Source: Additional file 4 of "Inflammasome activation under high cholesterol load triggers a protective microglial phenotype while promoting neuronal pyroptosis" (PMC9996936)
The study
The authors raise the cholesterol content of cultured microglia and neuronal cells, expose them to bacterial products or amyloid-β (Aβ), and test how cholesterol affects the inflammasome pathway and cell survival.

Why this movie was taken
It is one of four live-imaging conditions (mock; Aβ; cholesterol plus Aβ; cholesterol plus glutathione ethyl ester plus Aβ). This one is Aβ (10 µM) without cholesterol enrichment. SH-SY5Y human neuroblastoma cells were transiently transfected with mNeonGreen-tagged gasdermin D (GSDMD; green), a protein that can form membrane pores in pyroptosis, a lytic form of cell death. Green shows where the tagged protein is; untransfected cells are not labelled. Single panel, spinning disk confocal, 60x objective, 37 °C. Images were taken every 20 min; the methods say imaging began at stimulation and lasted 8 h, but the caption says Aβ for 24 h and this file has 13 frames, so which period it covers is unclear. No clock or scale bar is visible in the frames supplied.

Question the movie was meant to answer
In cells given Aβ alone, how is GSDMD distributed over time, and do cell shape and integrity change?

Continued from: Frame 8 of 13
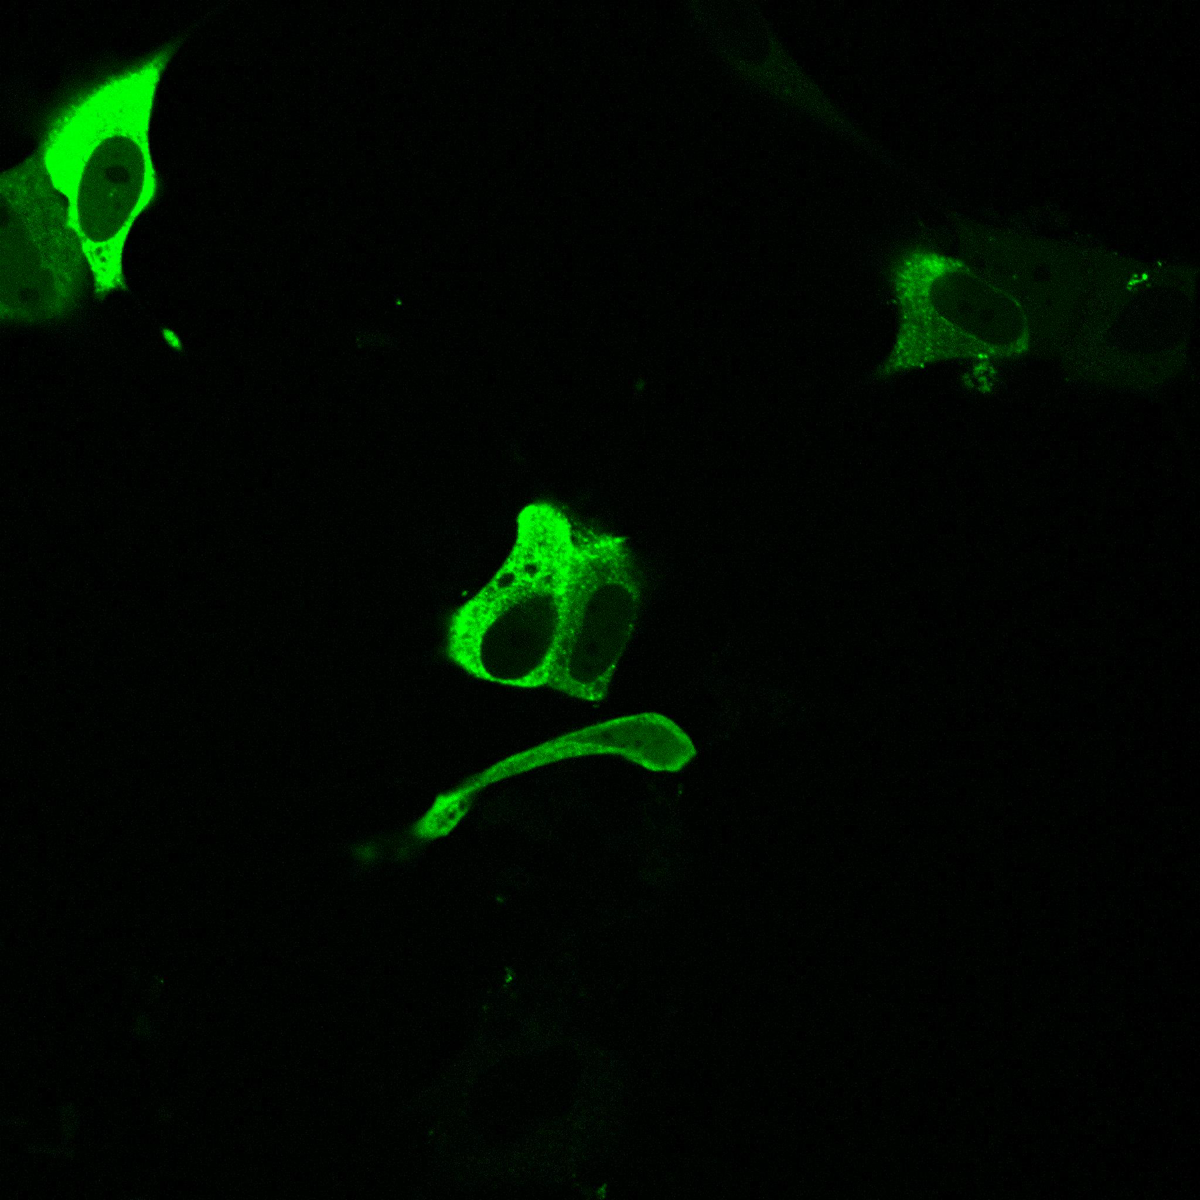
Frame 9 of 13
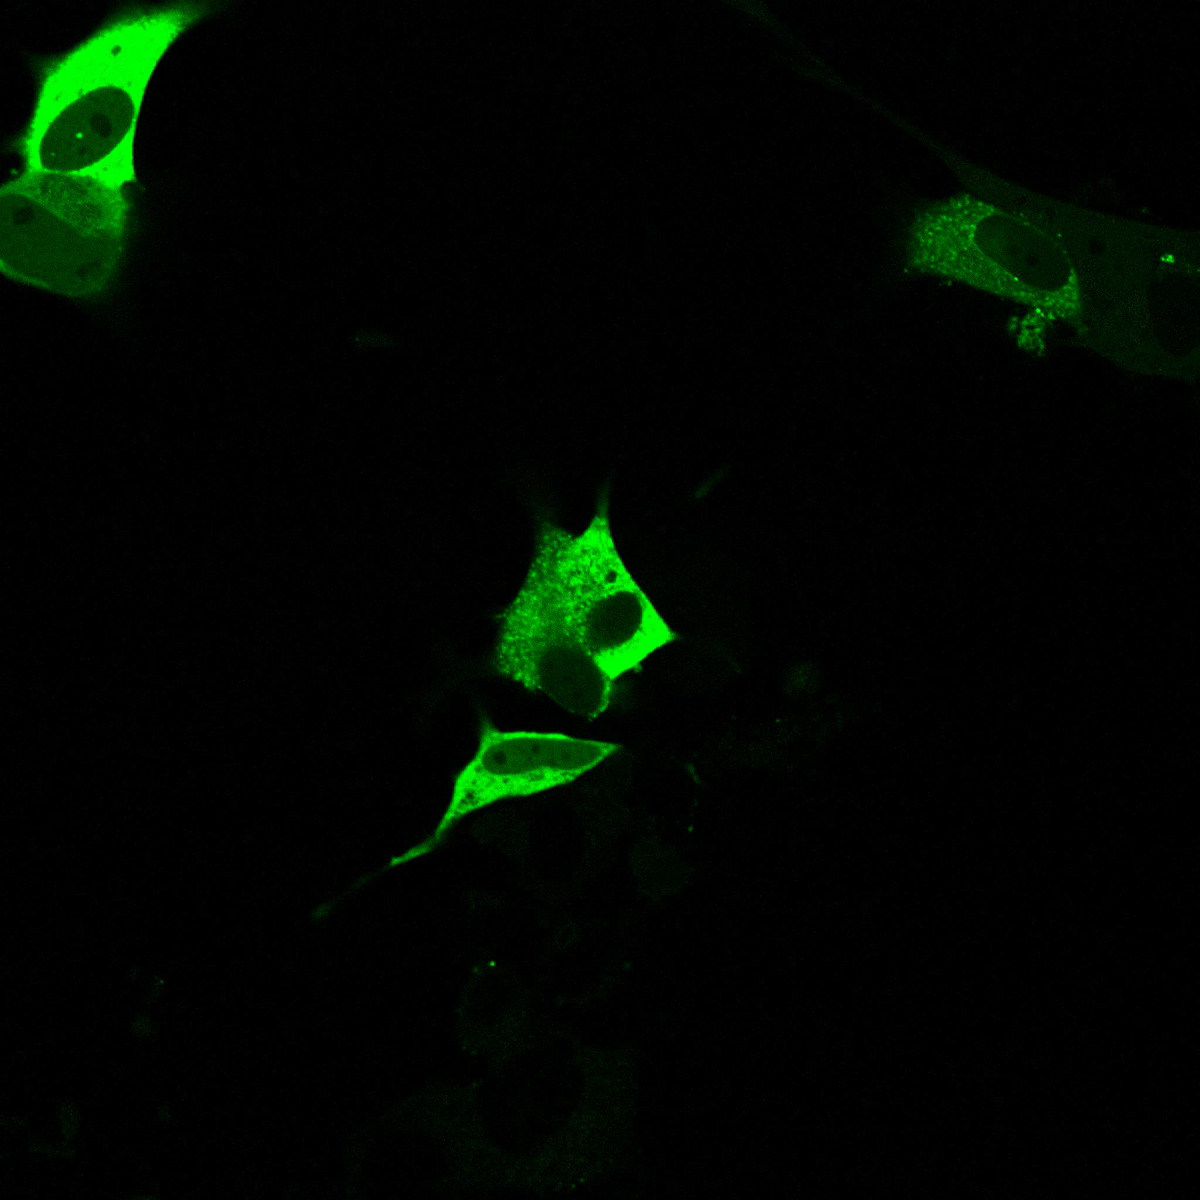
The central pair stays intact while repacking strongly, more consistent with live motility than with pyroptosis. Judged by brightness and its vacuole, the vacuolated cell is now on the other side of its partner, where it spreads into sharp, tensed corners. The line joining the two nuclei has turned by about 130°, so the cells probably pivoted around each other while staying in contact; one crawling over the other would look the same at this interval. The dimmer, granular partner has its nucleus displaced to the cell edge. A 20-min gap hides the exchange, so a swap in identity cannot be excluded. The smaller nuclear profile in the brighter cell could be compression or optical level, since its cytoplasm remains full of GSDMD.

The small cell shortens and thickens, and its elongated nucleus now lies closer to its thin process, as when a migrating cell pulls its nucleus along. Its stronger signal probably reflects thicker cytoplasm in focus.

The upper cell draws in its narrow end and packs against its neighbour. The lacy clump shifts with the polygonal cell, favouring attachment. The beaded edge beside the partner's nucleus is local, probably squeezed cytoplasm; no cell shows a continuous GSDMD membrane rim.

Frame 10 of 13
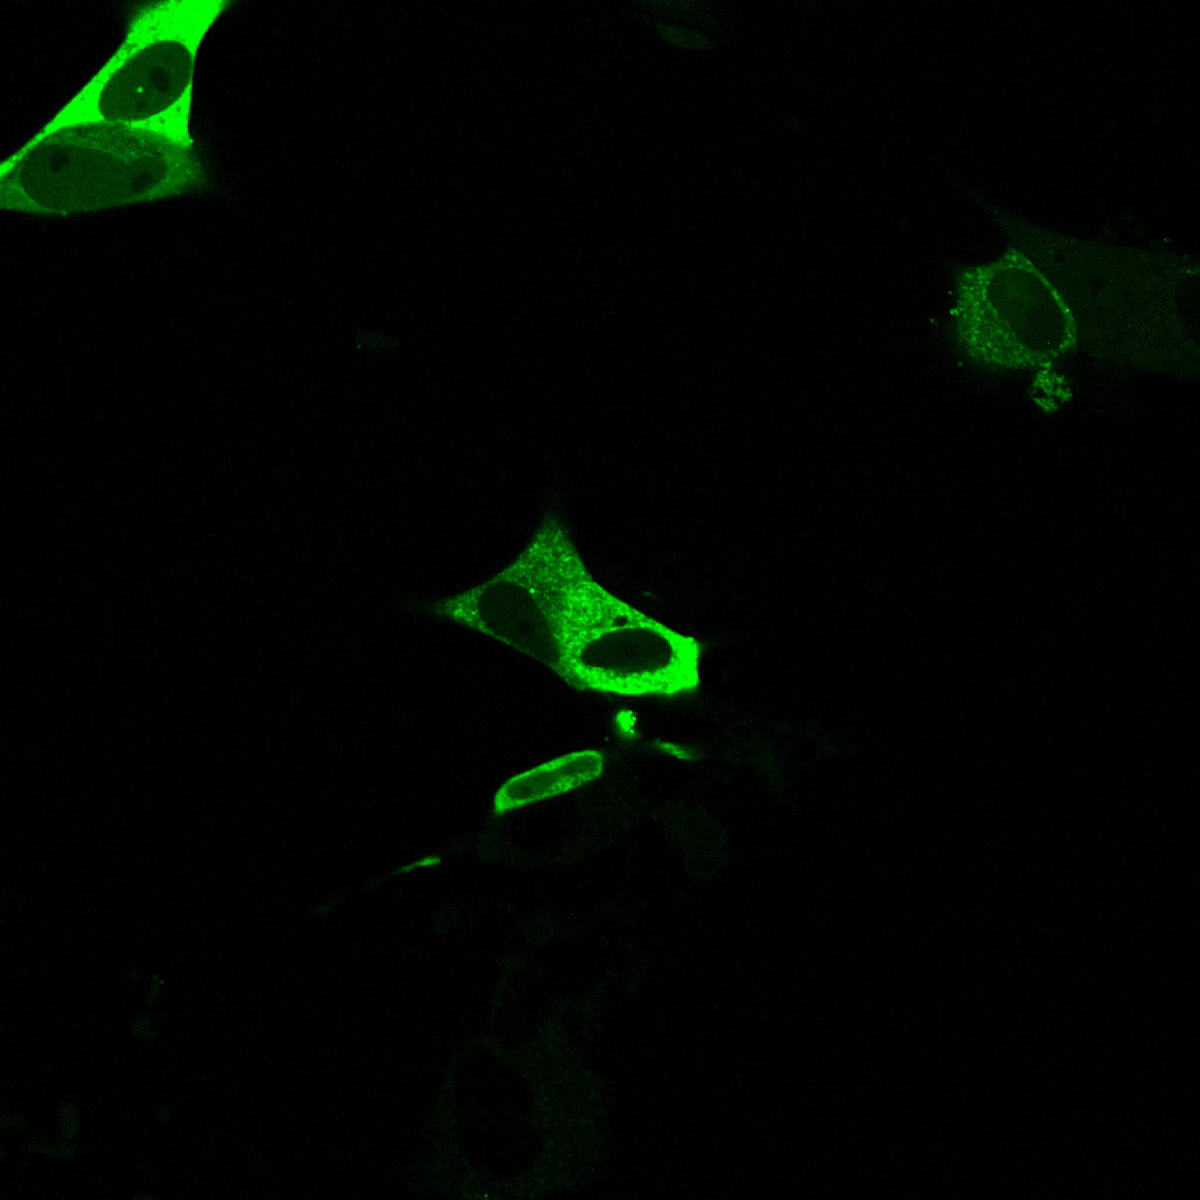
The small cell is now the one to watch. It has contracted, or its body has tilted partly out of the optical section, leaving a short rod almost filled by its nucleus. Its GSDMD border is probably the thin cytoplasm around that nucleus, not a pore-forming membrane rim, and it has not ballooned. A process segment remains along its former tail and a streak lies beyond its other end, roughly in line with the body, so these could be thin connected processes or pieces left by retraction. A compact, GSDMD-rich clump has appeared between it and the central pair. Either could have shed it, or it may have drifted in.

The pair respreads with its cytoplasm still full of GSDMD. The vacuolated cell's nucleus widens again, so its smaller profile was not lasting shrinkage, while the partner's nucleus moves inside a newly extended corner.

The polygonal cell compacts, with puncta just outside its free edge, probably on retraction fibres or shed, and its clump stays beside it. The upper cell stretches along its intact neighbour. No labelled cell has clearly lysed.

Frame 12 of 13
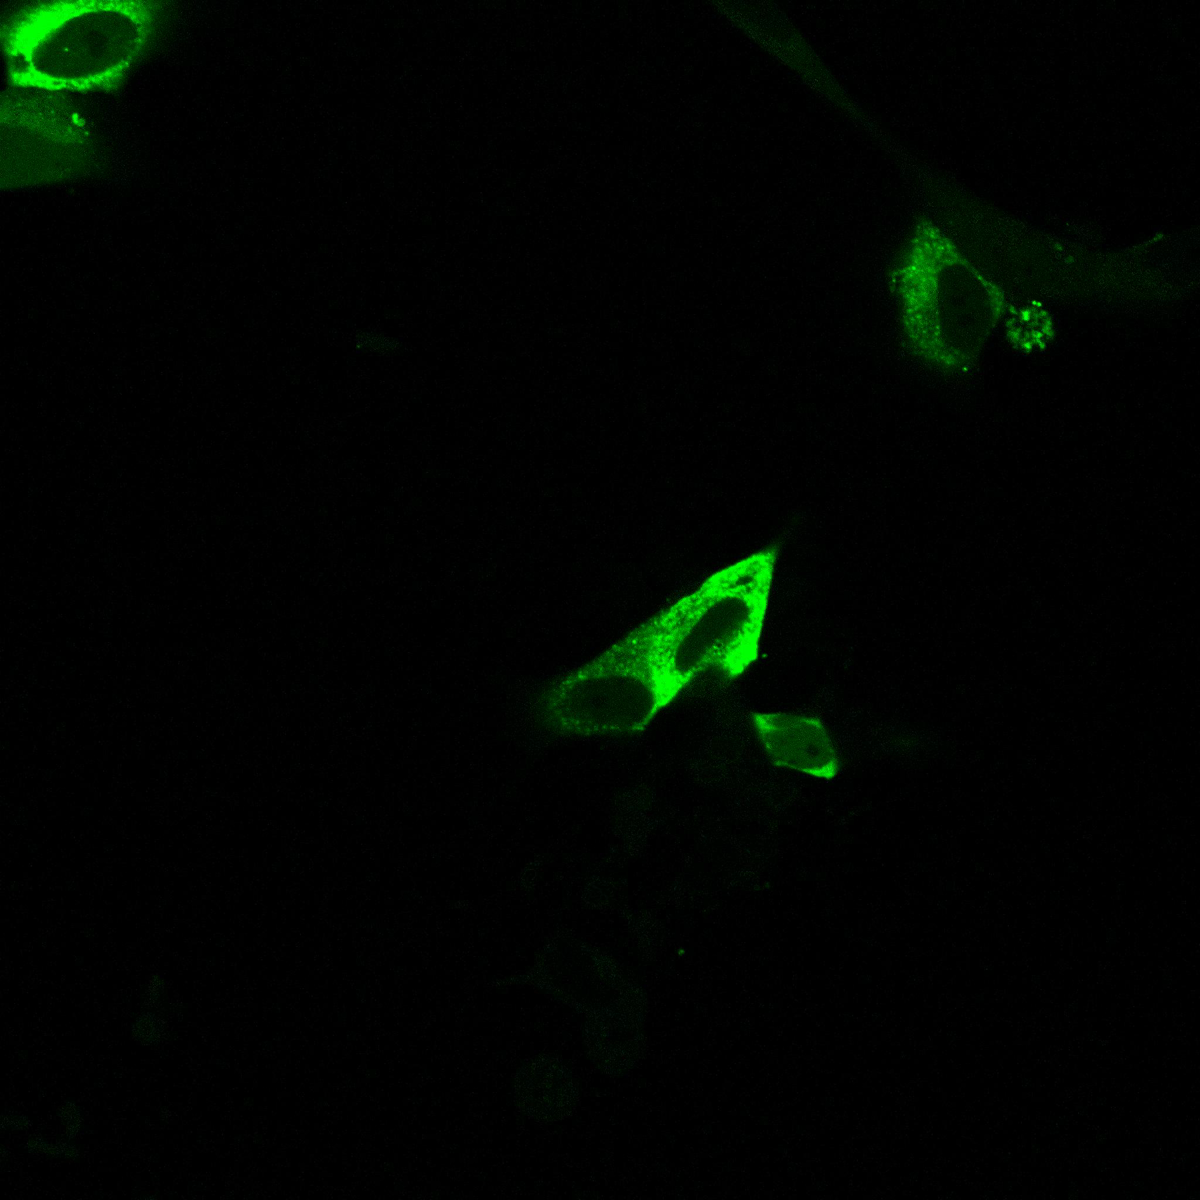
One faint cell below the central group has divided, so the culture still supports mitosis under Aβ. It was broadly spread with a large oval nucleus, then rounded up; its nuclear outline vanished and a thin dark bar crossed its centre, as condensed chromosomes aligned at metaphase would look when they exclude the signal. Two small, smooth, round bodies now replace it, probably the daughters. This rounding belongs to division, not death. The cell is so dim that its signal may be low GSDMD expression or autofluorescence.

The small cell has probably migrated rather than died, moving along the path of its thin processes. Its labelled profile first splits into two wedges, one trailing a long process, on either side of a dark, faintly outlined unlabelled cell, probably because its middle passed over or under that cell, outside the optical section. A compact, diamond-shaped cell with the same relatively high nuclear signal then lies near where that process led. The streak beyond its rod-like body was therefore more likely a leading process than a shed piece. The separate clump is gone, so its origin stays unknown.

The central pair turns and stretches. The vacuolated cell's largest vacuole flattens as the cell draws out a sharp tip, which fits deformation under tension better than progressive swelling. The upper cell is partly outside the field, so its shape can no longer be judged, but it and its neighbour, which shows bright puncta, keep their GSDMD. The polygonal cell's clump appears as a separate, speckled sphere. No cell shows a continuous GSDMD membrane rim or clear lysis.

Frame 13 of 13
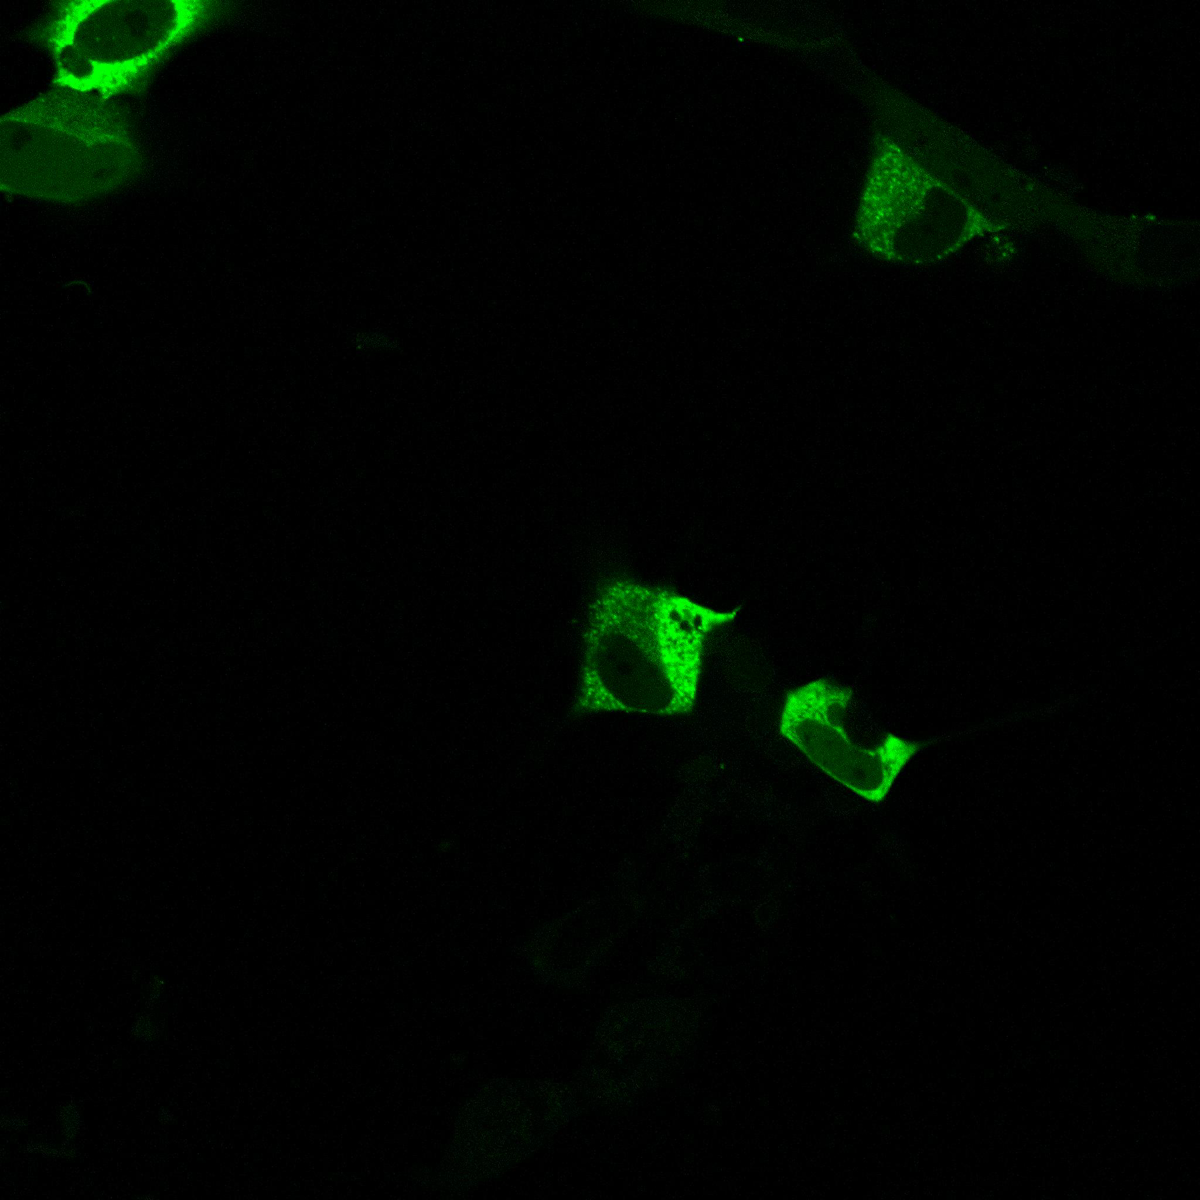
The labelled cells end the movie still reshaping and full of GSDMD, and the faint dividing cell completes its division. Its two round daughters have flattened and spread, still joined by a narrow waist, together covering about the same area as the mother did before rounding. Re-adhesion after division argues that both are alive.

The small cell respreads from a diamond into a C-shape with a long, thin process, and its elongated nucleus stays bounded with visible nucleoli. This supports survival and migration. A faint rounded body sits in its concave side, so the cell probably fits around an unlabelled neighbour.

In the central pair, the vacuolated cell becomes a narrow strip against its partner, with a hooked process and several vacuoles. Its nucleus is no longer visible, probably because it lies outside the optical section, since the cytoplasm remains bright. The upper cell, cut by the field edge, has a prominent vacuole beside its nucleus but no visible ballooning, while its neighbour loses its bright puncta. The polygonal cell and its clump shift together again; the clump now looks smaller and looser, from fragmentation or optical level.

Aβ alone therefore produced no clear lysis or continuous GSDMD membrane rim here. Sparse pores, cleavage, and lysis outside this window or in unlabelled cells remain untested.

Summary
GSDMD normally stays inactive in the cytosol. In other work, caspases free its N-terminal half, which builds plasma-membrane pores that can lead to swelling and lysis (PMC12012027). These Aβ-treated neuroblastoma cells instead kept moving and held their GSDMD for about 4 h, taking 20 min per frame; time since Aβ addition is unknown. At 0 min, most labelled cells were spread, with granular cytoplasmic GSDMD and weaker nuclear signal. By 60 min the brightest central cell had contracted, with spikes and a vesicle beside it, but by 140 min it had respread against a partner, its nucleus broad again. The pair then probably pivoted around each other. The small cell stretched into a long process at 140 min and shortened to a rod at 180 min. By 240 min it was probably the C-shaped cell further along, having migrated through a gap in visibility. Between 180 and 240 min a very faint cell rounded up, divided and respread as two daughters. Contraction was repeatedly followed by respreading, as expected of cells with working adhesions and cytoskeleton. Only the clumped bodies beside the polygonal cell, present from the start, looked like dying remnants.

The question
GSDMD stayed mainly cytoplasmic and granular, without a continuous membrane rim. Cell shape changed greatly but reversibly, and no labelled cell clearly ballooned or lysed. Frames 1, 8 and 13 show the retained distribution; frames 4 and 8 show contraction and recovery; frames 10 to 13 show the division and support survival of the small cell, though its identity is inferred. The study's mock movie looks much the same: motile, granular cells, with bright round bodies and fragments despite no Aβ. In the cholesterol plus Aβ movie the few labelled cells are mostly rounded and move little; one has an outlined edge from the first frame and fades to a few puncta. The movie answers partly: gross redistribution and lysis are absent among these few cells. It cannot exclude cleavage, sparse or repaired pores, later death or death of unlabelled cells; in other work, Aβ did raise cleaved GSDMD in SH-SY5Y cells (PMC10587142). One movie per condition, with different image size and brightness for the cholesterol movie, cannot establish the effect of cholesterol.

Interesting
1. Nuclear GSDMD signal differs between cells: about 0.3 to 0.55 of the cytoplasmic level in the small cell, higher in the upper cell's neighbour, about 0.25 in the partner and near 0.1 in the vacuolated cell when its nucleus is broad. It could reflect entry of smaller tagged fragments, import differences or out-of-focus light. The mock movie also mixes nucleus-filled and nucleus-excluded cells, so Aβ is not required. Z-stacks, fragment blots and an uncleavable mutant would test the cause.

2. Vacuoles persist in the vacuolated cell (frames 8, 13), and a large one lies in the upper cell at the end. They could be endosomes or macropinosomes, perhaps carrying Aβ, or an effect of overexpression; mock cells have vacuoles too. Their presence is clear, their identity a guess. Fluorescent Aβ, dextran and LAMP1 labelling, with tag-only controls, would help.

3. Two GSDMD-rich bodies accompany the polygonal cell: a dense round one seen in frames 1 to 7, and a lacy one on its free side in frames 1 and 4. The clump in frames 8 to 13 more closely resembles the lacy one. They may be tethered remnants. Attachment is likely, but their changing look follows optical level, so clearance is not shown. Annexin V, a membrane-impermeant DNA dye, a pH-sensitive label and z-stacks could distinguish tethering from engulfment.

